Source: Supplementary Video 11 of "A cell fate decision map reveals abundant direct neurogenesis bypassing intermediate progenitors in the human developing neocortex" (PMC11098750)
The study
The authors film basal radial glial (bRG) cells, progenitors that often carry a long thin basal process, in slices of human fetal cortex and of cerebral organoids grown from human iPS cells. Slices are then fixed, stained for fate markers (SOX2, EOMES, NEUN), and the filmed cells are matched to the stained ones to identify each daughter's fate.

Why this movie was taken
It belongs to the part on basal process inheritance and daughter fate in organoids (weeks 8-10). It shows a dividing bRG cell in a 300 µm organoid slice; no drug treatment is mentioned. Cells infected with a GFP retrovirus appear white on black; GFP shows cell shape, not fate, and other labelled cells may be in view. Single panel, spinning-disk microscope, 20x objective, maximum projection of an 80-100 µm stack. The printed clock, read as hours:minutes, runs from 14:00 to 43:30; the interval is not stated. Scale bar 20 µm.

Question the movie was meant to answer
When the bRG cell divides, what happens to its process, and how do the two daughters look and behave afterwards?

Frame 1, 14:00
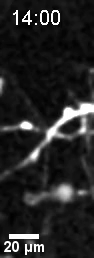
Basal radial glia are neural progenitors that have lost their attachment to the ventricular surface, and they are thought to help drive the expansion of the human cortex. Many keep a long basal process, which in other work can guide migrating neurons and carry signals to the soma. Before dividing, a bRG cell often moves its soma abruptly along the process (mitotic somal translocation), then rounds up. The process commonly persists through mitosis, so one daughter can inherit it while the other starts without it. This slice tests whether that unequal inheritance goes with different daughter behaviour. Cytoplasmic GFP reveals shape only; fate would have to come from SOX2, EOMES and NEUN staining afterwards.

No cell is visibly splitting yet. Several labelled cells send processes through the tissue: a thick, strongly labelled fibre with swellings runs obliquely, a small elongated body sits on a thin fibre beside it, and below lies a rounded soma about 10 µm across with extensions on both sides, one ending in a swelling. Any of these could be a progenitor or a young neuron, and roundness alone does not establish mitosis. Because the stack is projected, fibres that cross, including the apparent loop, may lie at different depths and need not be connected. The dividing cell cannot yet be identified.

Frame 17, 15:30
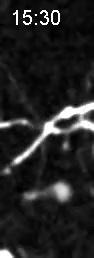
The thick labelled fibre is carrying material along its length and exploring with its tip, while no cell divides. At 14:00 its lower arm bore a distinct swelling; that swelling thinned by 14:15, and by 14:30 the arm ended in a small knob. At 14:45–15:00 the tip forked into two thin prongs, one reaching toward the smaller cell, and by 15:15 it was a single knob again. A growth cone that splits and then withdraws a prong would do this, as in migrating cortical interneurons [PMC7642122], so this arm may be a leading process. A fuller stretch meanwhile spread down from the junction, leaving by 15:30 a thick arm with a narrow beaded tip. The branch across the loop thickened too. Cytoplasm or organelles moving through the processes would probably produce this; a neighbour's process sliding past is also possible in projection.

The body on the thin fibre shrank by 14:45 and was gone from that spot by 15:30, so it was probably a travelling varicosity rather than the small cell body I suggested.

The rounded soma below stays whole; its bead-like extension on one side fades while the opposite one persists with a reshaped end. A bright structure, perhaps another cell, enters at the lower edge. The bRG cell remains unidentified.

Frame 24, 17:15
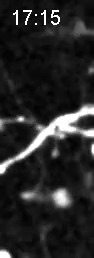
The thick fibre is reorganising its branches and tip, and no labelled cell has divided. By 15:45 the side branch joins the main shaft through a broad bridge, where only a faint link showed before; the gap beside the junction then shrinks steadily and is almost closed by 17:15. Probably the branch base is sliding along the shaft, or two adjacent processes are zippering together by adhesion. In projection, one fibre drifting over another could look the same. Meanwhile the narrow tip of the lower arm fills into a blunt knob by 15:45–16:00 and reaches the edge of view by 16:30, consistent with slow growth and cytoplasm moving into the tip.

A thin side process with a swollen end keeps changing length and angle below the junction, as an exploratory protrusion might. The rounded soma stays single and nearly in place for the whole interval. Over three hours without division argues against it being in an ordinary mitosis. A faint body appears at the top around 16:45 and has flattened and dimmed by 17:15, perhaps a cell passing through.

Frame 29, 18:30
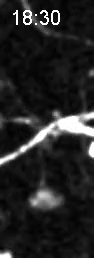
The smaller labelled cell is shifting its soma, still without dividing. At 17:15 its compact body and the bead beside it are joined by a faint bridge. From 17:45 the bridge fills, and by 18:30 there is one broad, dimmer soma between the two old positions, with a thin process rising from it towards the thick fibre. The bead was therefore probably a dilation of this cell, into which nucleus and cytoplasm were pulled, as in the nucleokinesis of migrating cells. GFP alone cannot show the nucleus.

The thick fibre's gap finally closes, and its junction becomes a solid, swollen mass by 18:15 while the lower arm thins. Cytoplasm is probably collecting there, perhaps with an arriving soma, though overlapping fibres remain possible. A swollen-tipped protrusion shoots from the junction by 17:45, peaks at 18:00 and largely retracts by 18:30, as exploratory filopodia do.

The upper body leaves view by 18:15, trailing a thin beaded process, which supports migration.

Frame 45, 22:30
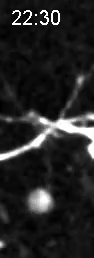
The smaller cell is now the best candidate for the dividing bRG cell, because it has gathered itself into a rounded soma while keeping a process. The broad, irregular soma of 18:30 brightens by 19:30, gradually loses its side bulge and is nearly round by about 20:45, with little change in projected area (roughly 220 µm²); by 22:30 its outline is smooth but no smaller. In other cells, cortical actomyosin tension and osmotic swelling drive mitotic rounding [PMC7423972]. This change is slow and then stalls, so it is more likely a cell withdrawing its side extensions before mitosis, or at rest, than mitotic entry itself, and GFP does not show chromosomes. The thin process toward the thick fibre stays faintly visible throughout, so rounding has not removed it. The soma shift I likened to neuronal nucleokinesis may have been pre-mitotic movement.

The thick fibre's gap has reopened, so its earlier closure was not lasting fusion. Short protrusions sprout and bend at the junction from about 20:00, and by 22:30 a long, bulb-tipped one runs upward, probably exploratory growth, although it may incorporate a faint fibre already there.

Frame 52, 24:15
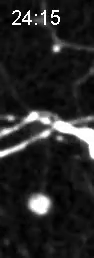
The smaller cell stays round and undivided, still on its thin process. Its soma varies slightly in outline and brightness, then looks more compact and bright at 24:15, with no furrow or elongation. Its outline has now been nearly round for more than three hours, so roundness alone does not mark mitotic entry here. Late G2 rounding, a slow mitosis or a non-mitotic rounded state all remain possible, since GFP does not show chromosomes.

The thick fibre meanwhile grows a new branch. A stubby, hooked protrusion appears at the junction by 22:45, extends above and beside the existing lower arm with a swollen tip by 23:30, and reaches the edge of view by 24:00. Growing actin and microtubules probably drive this, with the swelling acting like a growth cone. The upward protrusion shortens at 23:00 and is gone by 23:30, leaving a faint kinked fibre, which supports overlap with a separate process.

Near the top, another thin process develops a bulb at its bend by 24:00–24:15, perhaps a new side branch.

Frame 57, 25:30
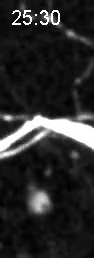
The thick fibre's owner is filling the branch it has just grown, while the smaller cell loses its rounded look without dividing. The new branch, the upper of the fibre's two arms, is thin and faint at 24:30 but filled by 24:45, then keeps widening. By 25:30 it forms one broad, nearly uniform band with the main shaft, whose bend has straightened, while the older lower arm stays thin. Cytoplasm is probably being directed into the new branch, and straightening suggests tension. A soma approaching from outside the view could drive both, but a second fibre sliding over it is also possible. Migrating cortical interneurons repeatedly extend and retract leading-process branches to set their direction [PMC7642122], so this may be a migrating cell choosing a path.

The smaller cell becomes teardrop-shaped toward its thin process by 24:45, then dims. By 25:30 its outline is uneven, with a dark spot at one side and no second cell. This weakens my case for it as the dividing bRG cell. Relaxation, stress or drift in depth could explain the change.

Near the top, the bulb draws back into its fibre, so it was a transient swelling or protrusion, not a lasting branch.

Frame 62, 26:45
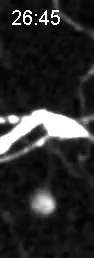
A labelled soma has probably moved along the thick fibre to its junction and is heading into the newer branch, which makes this cell look migratory. At 25:30 the main shaft was a broad band running out of view. Its outer end narrows from 26:15, and by 26:30–26:45 it is a wedge-shaped body tapering to a point, with a fainter thin process beyond, while its wide end fills the junction. This supports the approaching soma I suggested earlier over simple cytoplasmic flow. In other bRG cells, actomyosin contraction drives a soma translocation before mitosis, which could look similar, but nothing has rounded or divided yet.

The newer upper arm stays thick, whereas the older lower arm dims and thins by 26:00–26:15 and keeps a swelling near its base, as expected if cytoplasm follows the chosen branch and drains from the other. A neighbouring thin process develops brighter beads.

The smaller cell is compact and round again by 26:45, with its thin process still visible, so its uneven shape was temporary and it remains a possible dividing bRG cell.

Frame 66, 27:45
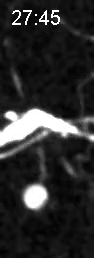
The smaller cell is now the stronger candidate for the dividing bRG cell, because it tightens into a sphere while its process fills. At 27:00 its soma is uneven and dim. It is rounder by 27:15, with a bead on its process just above it, then brightens sharply to a smooth, compact sphere by 27:45, shifting a few micrometres toward the thick fibre. Its projected area hardly changes, so it has probably thickened in depth, as a truly spherical cell would, although movement through depth could also brighten it. No furrow shows.

The process becomes clearer by 27:15. Beyond the thick fibre, a long thin fibre roughly in line with it brightens about threefold between 27:00 and 27:30, while neighbouring fibres do not. It is probably the far part of the same process, which therefore passes the thick fibre and reaches at least 50 µm farther. Varicosities are known on bRG basal processes in M phase [PMC6710321], which suits the bead.

The body in the thick fibre has probably moved on past the junction into the newer upper arm: its wedge narrows mainly between 27:30 and 27:45, while that arm widens. Continued travel without rounding favours a migrating cell over pre-mitotic translocation. The older lower arm loses its basal swelling, probably as its cytoplasm redistributes.

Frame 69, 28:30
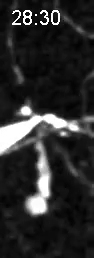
The smaller cell divides, confirming it as the dividing bRG cell, and its process goes to one daughter. It is still a single sphere at 28:00; by 28:15 a cleavage furrow has split it into two similar-sized lobes lying mostly side by side, across the line of the process. An actomyosin ring probably drives this cut, which follows rounding at 27:15–27:45 at a normal mitotic pace. Near the soma the process thins to a faint, broken-looking thread during cleavage but keeps its path above the lobe nearer to it, and its probable far part stays visible beyond the thick fibre. Other dividing radial glia also keep a fibre reduced to scattered varicosities, which thickens again after cytokinesis in one daughter [PMC5290330].

By 28:30 that daughter has stretched into the process, which is suddenly thick and strongly labelled almost to the fibre, probably because cytoplasm flows back as the rounded cortex relaxes. Its sister stays compact with no visible process. They still touch, so abscission may be incomplete, and GFP cannot yet tell their fates.

In the thick fibre, the junction pinches to a narrow neck and the trailing shaft beads while the upper arm stays broad, further supporting a migrating soma.

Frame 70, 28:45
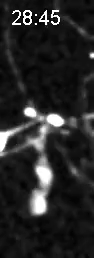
The two daughters are moving apart, and the process stays with the upper one. The inheriting daughter, drawn out along the process at 28:30, has gathered into a compact oval body a few micrometres further up it, while the process above narrows again. Its cytoplasm has probably been pulled together as it moved, so the thick, strongly labelled process at 28:30 was transient. Its sister has lengthened from a sphere toward the upper daughter, and a thin, dim neck still joins them. This could be a late intercellular bridge or just overlap, so abscission remains uncertain. Elongation suggests the sister is leaving its rounded mitotic state, but it has no clear process of its own.

The inherited process widens into a triangle where a faint side fibre, the migrating cell's older arm, meets it, probably a crossing. Beyond the thick fibre, the long thin fibre now reaches almost to this point, which supports it as the far part of the inherited process.

In the thick fibre, the broad body has moved on along the upper arm to the edge of view, leaving a thin trailing process and two bright swellings. This strongly supports a migrating cell.

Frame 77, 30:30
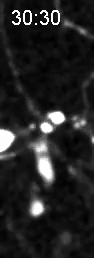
The two daughters separate, and only the upper one keeps a substantial process. The neck between them thins by 29:15, and from 29:30 a gap replaces it, so abscission has probably finished, about an hour after furrowing, although a bridge too thin or dim to detect could remain. Both somata stay nearly in place, so the gap opens mainly by loss of the neck. The inheriting daughter lengthens along its process, which becomes broad and strongly labelled by 30:30, probably as cytoplasm spreads back into it. From 29:00, with the migrating body gone from the crossing, this process appears to run on into the long thin fibre beyond, so the daughter probably holds a long basal process. Its sister shrinks to a small round body with only a faint wisp on the facing side, perhaps a bridge remnant or a budding process. The daughters now differ in shape; their fates remain unknown.

Along the thick fibre, the two bright swellings come together by 29:00 and part again by 30:30. The link to the departing body beads and fades by 30:15 as that body rounds, suggesting its trailing process is retracting or breaking up.

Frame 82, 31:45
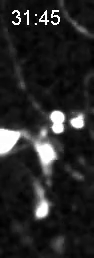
The sister daughter starts to grow a process of its own, while the inheriting daughter pulls its soma further along the old one. The sister's faint wisp persists and thickens, and by 31:30–31:45 it is a clear extension from a now teardrop-shaped soma, reaching toward and alongside the upper daughter. That makes a budding process likelier than the bridge remnant I considered at 30:30. Actin and microtubules probably drive its growth, so lacking the inherited process at division does not mean remaining without one.

The inheriting daughter's soma climbs by roughly half its length, mostly by 31:15, shortening and broadening as a tapered tail forms behind it. Actomyosin contraction could drive this. Its leading end spreads into faint arms, one toward the withdrawn migrating body, though contact cannot be told from overlap.

The thick fibre's two swellings become touching spheres, and a third enters from the side at 31:00–31:45. They now look more like cell fragments or small rounded bodies than varicosities.

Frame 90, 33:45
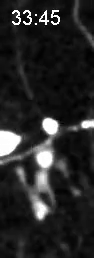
The two daughters are becoming more alike, as both now put out active processes while their somata stay nearly in place. The sister extends its new process to a long, thin projection by 32:30, shortens it to a thick stub at 32:45, then re-extends it with a swollen tip by 33:30–33:45. This probing is probably driven by actin and microtubules, and shows that the new process is still unstable.

The inheriting daughter's tail sprouts a broad, branching foot from 32:15–32:30, and by 33:45 the tail is thick and forked while the soma is smaller and rounder, so cytoplasm has probably shifted backward. The daughters' processes meet or overlap already at 32:30, but this need not mean they have reconnected. A fibre curving beneath the migrating body now meets the inheriting daughter's leading end. It follows the track of the migrating cell's older arm, so it is probably a crossing neighbour or a new contact. The inherited process is more likely the long thin fibre beyond the crossing, which is still there.

The bright spheres regroup, and one moves away by 33:30 along a thin thread. This makes mobile swellings on a process likelier than the free fragments I favoured at 31:45.

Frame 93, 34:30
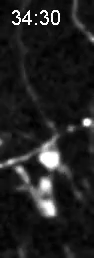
The migrating cell retracts its trailing process and leaves, while both daughters keep remodelling. At 34:00 the bright sphere at the old junction is gone and a thick arm from the migrating body reaches nearly to its place. By 34:15 that arm has been absorbed into a rounded body, and by 34:30 the cell is almost out of view. The sphere was therefore probably a swelling on this cell's trailing process, pulled in by actomyosin contraction, which further weakens my free-fragment idea. Another bead stays behind on a thin thread.

With the crossing cleared, the long thin fibre can be followed down to the inheriting daughter's leading end, as expected of its inherited process. The curved side fibre outlasts the departed cell and lines up with the beaded thread beyond the soma, so it may be a separate neurite crossing here. The inheriting daughter's soma broadens by 34:15–34:30 and a faint side process meets it, while its tail condenses into a bright bulb divided from the soma by a dim gap. Cytoplasm has probably moved partly back into the soma. The bulb also overlaps the sister's process, so its owner is uncertain.

The sister keeps its long, swollen-tipped process, which shows a faint side branch by 34:30.

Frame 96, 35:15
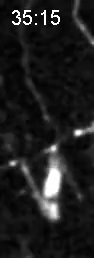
The inheriting daughter reverses direction, pulling its soma back from the crossing by about 15 µm in 45 minutes, down into its own tail and toward its sister. At 34:45 the soma becomes teardrop-shaped and a bright neck fills the gap to the bulb. By 35:00 the two form one long body, which by 35:15 has contracted into the lower position, leaving a dim stalk topped by a bright bead. The bulb therefore belonged to this daughter, settling the ownership I left uncertain at 34:30. A dilation forming ahead and the soma then entering it within about half an hour resembles nucleokinesis, probably driven by microtubule pulling and actomyosin contraction, though GFP cannot show the nucleus, and progenitor somata also translocate.

The long thin fibre beyond the crossing persists unchanged while the soma leaves, and the stalk still points to it, so the daughter has probably moved away from its inherited process's crossing without losing the process. The curved side fibre thins and beads. The sister's soma stays in place, still separated by a narrow dark gap, and it keeps its long process, though the side branch fades.

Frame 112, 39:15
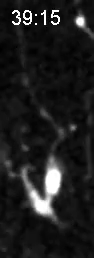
The sister daughter turns bipolar and the inheriting daughter settles with a slender process, so both now have processes. The sister's soma brightens and lengthens, shifting a few micrometres toward its first process mainly between 37:15 and 38:00, as cytoplasm probably gathers there. By 38:30 it has extended a second, thin process on the opposite side, which is shorter by 39:15, while its first process changes from a swollen tip to a small fork. Such cycles of growth and retraction, probably driven by actin and microtubules, would suit a migrating cell or a progenitor rebuilding its shape. In dividing radial glia elsewhere, the daughter without the fibre also regrows its own [PMC5290330].

The inheriting daughter stops translocating. The bead above its soma shrinks and is absorbed by 38:00, leaving a smooth taper that now joins the long thin fibre through a short kinked stretch, visible from about 37:00. This is the clearest view yet that it still holds a long process. The curved side fibre fades after 36:00, leaving that process in place, so it was probably a separate neurite or a temporary contact. A thin strand links the base of the inheriting soma to the sister's soma, probably contact or overlap, not refusion.

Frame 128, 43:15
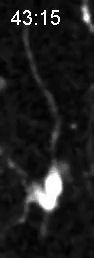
The inheriting daughter keeps one long process while its soma slides back against its sister, and the sister gives up the bipolar shape I described at 39:15 and becomes multipolar. From 40:00 the inheriting daughter's process turns from a beaded, kinked thread into a smoother fibre whose label roughly doubles by 41:30–41:45, then fades again by 43:15; the kink straightens by 42:30–43:15. Cytoplasm has probably moved into it and partly out again. Between 41:30 and 42:30 the soma moves about 5–8 µm away from it, which probably pulls it taut; its link to the soma is faint at 42:30 but in line and clear again by 43:15.

The sister's opposite process is still extended at 40:45, shortens by 41:15 and is gone by 42:30. Its first process loses its fork and re-extends as a long thin thread to the edge of view by 41:30, then breaks up into faint beads by 43:00. A side spike seen at 41:45 becomes a broad foot whose downward branch comes and goes, strong at 43:15, when another thin process also appears below. Actin and microtubule remodelling probably drives this exploration. The somata come together and overlap by 42:15–43:15, probably contact rather than refusion. Multipolar shape could suit an intermediate progenitor or young neuron, but only staining can decide.

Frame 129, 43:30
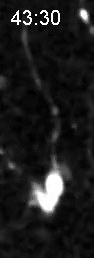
The sister daughter pulls in its newest processes, while the inheriting daughter keeps its long one. Within 15 minutes the sister's downward branch fades to a barely visible trace, the thin process below disappears, and its broad foot is reduced to two short, blunt stubs. Actin disassembly and contraction probably withdraw them, although such fine processes could also dim by draining or drifting in depth. The multipolar shape I described at 43:15 was therefore at least partly transient.

The inheriting daughter's process still runs from its tapered soma, with a new bead at its bend, probably a local pocket of cytoplasm or cargo. The somata remain in contact or overlapping.

By the end, about 15 hours after division, the daughter that inherited the process apparently still has a long one, while its sister has repeatedly grown and lost its own. This is lasting morphological asymmetry, but whether their fates differ needs the SOX2, EOMES and NEUN staining.

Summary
Basal radial glia are progenitors whose basal process can persist through mitosis and pass to one daughter. Here the progenitor first shifted its soma (17:15–18:30), then became nearly round by about 20:45, hours before dividing. It briefly lost that shape, tightened into a bright sphere at 27:15–27:45 and cleaved by 28:15, probably by actomyosin contraction. Its process filled as it rounded: the near part by 27:15 and, beyond a crossing thick fibre, a long thin stretch by 27:30. By 28:30 one daughter was drawn out along it. The daughters' visible link was lost around 29:30, suggesting abscission.

The sister grew its own process by 31:30–31:45, while the inheriting daughter climbed its process, then reversed toward the sister by 35:15. The sister was bipolar by 38:30 and multipolar at 43:15, then withdrew its newest processes by 43:30. The inheriting daughter kept one long process, and the somata ended touching or overlapping. A neighbouring cell, probably migrating, grew a new branch (22:45–24:00), moved its body into it (26:30–28:45) while its older branch thinned, and left by 34:30. Actin and microtubule remodelling probably drove these shape changes.

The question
The process persists through division and goes to one daughter: near the soma it is thin and broken at 28:15, and by 28:30 it is broadly continuous with the upper daughter while the sister has none. The movie shows this clearly. Lack of inheritance does not leave the sister bare: it builds processes (31:45, 34:30, 38:30) but repeatedly loses them. The inheriting daughter moves more, then settles with a long process (43:30). This is probably the original one: the long thin fibre brightened together with the mother's process at 27:15–27:30, remains visible afterwards, and joins the daughter visibly from 37:00. Its link is less certain near the crossing fibres, especially at 33:45–36:00, when a curved side fibre also met the soma. Overall, the movie answers the question partly: inheritance clearly, retention probably, behaviour for one pair only, and fate not at all, since GFP reports only shape.

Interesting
First, the progenitor's outline was nearly round for most of the seven hours before division at 28:15; the sharper change was its brightening at 27:15–27:45. Another organoid bRG cell in this study also kept a rounded soma for hours before dividing. This could be a long G2 or temporary withdrawal of side processes. The shape is clear, the cell-cycle stage unknown. Filming more cells with a chromatin label and a FUCCI reporter would distinguish these.

Second, the process brightened as the cell rounded, about threefold in its far part, then broke into a thin thread near the soma during cleavage and was thick again by 28:30. In other radial glia the fibre thins during M phase as cytoplasm streams to the soma, then re-expands [PMC5290330]. Here rounding may first push cytoplasm outward. I am moderately confident of refilling, less of its direction, as a depth shift could contribute. Photoactivating GFP in the process or soma, with membrane and chromatin labels, would track flow.

Third, the inheriting daughter moved back toward its sister by 35:15 and again at 41:30–42:30, and the somata were together to 43:30. The approach is clear, but contact is uncertain in projection. Contact could allow Notch signalling between sisters. Three-dimensional imaging with membrane labels and a Notch reporter, followed by Notch inhibition, would test this.

